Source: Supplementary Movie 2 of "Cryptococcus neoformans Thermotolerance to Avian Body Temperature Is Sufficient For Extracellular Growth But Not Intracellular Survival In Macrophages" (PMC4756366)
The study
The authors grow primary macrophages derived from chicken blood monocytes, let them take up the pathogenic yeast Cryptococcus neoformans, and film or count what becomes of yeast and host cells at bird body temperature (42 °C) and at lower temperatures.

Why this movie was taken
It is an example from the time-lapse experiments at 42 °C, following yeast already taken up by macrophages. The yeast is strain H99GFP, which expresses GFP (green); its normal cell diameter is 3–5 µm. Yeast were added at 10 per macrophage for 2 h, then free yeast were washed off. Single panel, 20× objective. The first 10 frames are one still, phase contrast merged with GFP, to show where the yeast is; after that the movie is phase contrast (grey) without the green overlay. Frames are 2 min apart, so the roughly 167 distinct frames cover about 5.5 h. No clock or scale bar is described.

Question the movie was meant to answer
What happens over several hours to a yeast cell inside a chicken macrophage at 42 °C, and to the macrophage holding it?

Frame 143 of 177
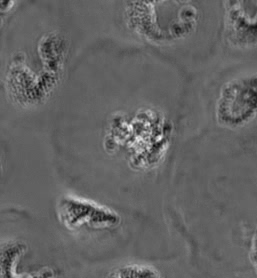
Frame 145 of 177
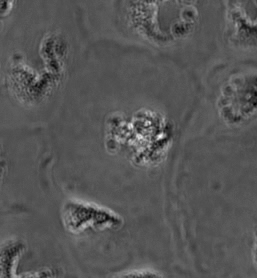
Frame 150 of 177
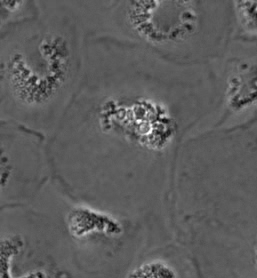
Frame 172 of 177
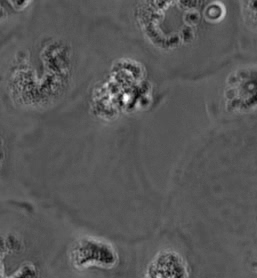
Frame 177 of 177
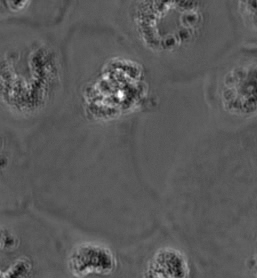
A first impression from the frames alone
One whole, unbudded yeast leaves a living chicken macrophage at 42 °C. Seen: a bright-walled sphere sits among the large round bodies (frames 150-161), and by frame 166 a sharp, haloed sphere of similar size lies just outside the margin. The host keeps its granules and thin sheet to frame 177. Known: mammalian macrophages release Cryptococcus without lysis by phagosome-plasma membrane fusion (PMC2920849). Inference: this is the same process at bird body temperature, with no yeast growth visible beforehand. It would mean release does not need an enlarging yeast load. That the sphere is the GFP-marked yeast is probable, not certain, because two blurred stretches break the track.

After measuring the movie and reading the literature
Yeast leaves a bird macrophage, as authors reported
One swallowed yeast cell pops out of one chicken immune cell within two minutes, leaving the cell still spread 24 minutes later; this is exactly the event the authors made the movie to show and printed in their Figure 4b.

One yeast cell leaves one chicken macrophage late in this movie, and the macrophage is still spread afterwards. The limits come first: no dye tests whether the yeast was fully enclosed, whether the host membrane stayed sealed, or whether the phagosome fused with it, and only 24 increasingly blurred minutes follow release.

The sphere is recognisable among the host's large round bodies in 16 of 16 consecutive frames, 149-164, moving 1-3 px per frame over the last few. In a single 2-minute step it jumps 21 px past the margin to lie free at frame 165, then drifts out of the field after frame 172. A neighbouring body in the same host never moves more than 2.8 px per frame and stays inside. The sphere carries no visible bud. Its wall ring stays at 9-10 px between frames 132 and 164. A larger ring of 11.5 px after release comes with loss of focus. Size over the whole five hours could not be measured.

The first reader worried that two blurred stretches break the link to the green yeast. The paper closes the later gap. Figure 4b prints this event with GFP at 4 h and 5 h, panels that match about frames 132 and 162 by eye, and the green body in both is the sphere later outside. A backward track through the blur agrees, weakly in its worst frames. Continuity before 4 h is inferred.

The reading is vomocytosis, release without lysis. Detachment from the surface is not formally excluded, but the sphere's place within the moving vesicle cluster and its abrupt exit argue against it. Membrane fusion is borrowed from mammalian work.

Release also occurs in two of four other movies opened, both at 37 °C. The followed hosts in S1 and S5 keep their yeast in the frames viewed. In the present movie the flanking host sheds a sphere around frames 60-63, but that one had been sitting at the edge and may have been attached outside.

None of this is new. The supplement labels the movie an example of vomocytosis at 42 °C. The text reports it, Figure 4a counts it at about 18% against 16% at 37 °C (P=0.49), and the Discussion says it persists 'when proliferation is severely restricted'. In human cells, expulsion can come soon after uptake, though it correlates with proliferation across samples, and virus raises it without changing proliferation. The observation is right and the interpretation is right, and both belong to the source paper.

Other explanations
(1) Surface-bound yeast that detaches, about 4%. For: no impermeant dye, and a 20x projection. Against: it sits within and moves with the vesicle cluster, pressed against its neighbours, and leaves abruptly. This rival is stronger for the flanking sphere, which sits on or at the edge of its host and shifts in and out of focus before leaving. (2) A host vacuole or a passing yeast rather than the marked one, about 1%. Against: GFP on this body at '5h' in Fig. 4b and frame-by-frame visibility to frame 164. The flanking sphere is a different object and goes off the right edge at about frame 71. (3) Lytic release, about 1%. Against: sheet and granules persist to frame 177; delayed death beyond 24 min is not excluded. (4) Splice or focus artefact, under 1%. The only splice found is the still at the start; an illumination or focus jump at frame 140 (difference 18.3) is before the event, and frames 160-166 are in fair focus.

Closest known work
Nearest: PMC4756366 (opened), the source paper; same event, same reading, same implication, so nothing is left as new. PMC2920849 (opened at passages): non-lytic expulsion in mammalian macrophages with evidence for phagosome-plasma membrane fusion; differs in host and temperature; it says expulsion needs live yeast, not that it needs growth. PMC5875765 (opened at passages): human macrophages, expulsion 'either immediately or a few hours after engulfment'; it also reports that expulsion and proliferation correlate across samples (R²=0.25), which cautions against calling them wholly independent. PMC7046190 (opened at passages): virus raises vomocytosis with proliferation unchanged. PMC9302974 (opened at passages): release and transfer between macrophages linked to phagosome stress; relevant to the flanking sphere. PMC5900056 (abstract opening only): release from Dictyostelium. PMC3430864 (abstract only): similar release of Candida.

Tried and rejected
Measuring yeast size from frame 12 failed because the ring fit locked on neighbours. A frame-difference test of host viability is confounded by falling focus. Reading the 11.5 px ring after release as swelling was set aside as defocus, not disproved. The idea that the released sphere came from the flanking host was rejected. The backward template track was used only as support, because its correlation falls to 0.53 in blur. One script stopped with an error after printing the track; the track values were used and the rest was rerun. Two groups of free yeast in S3 that I might have counted as releases are drifting past. The literature search by words in titles and abstracts found no other avian study.

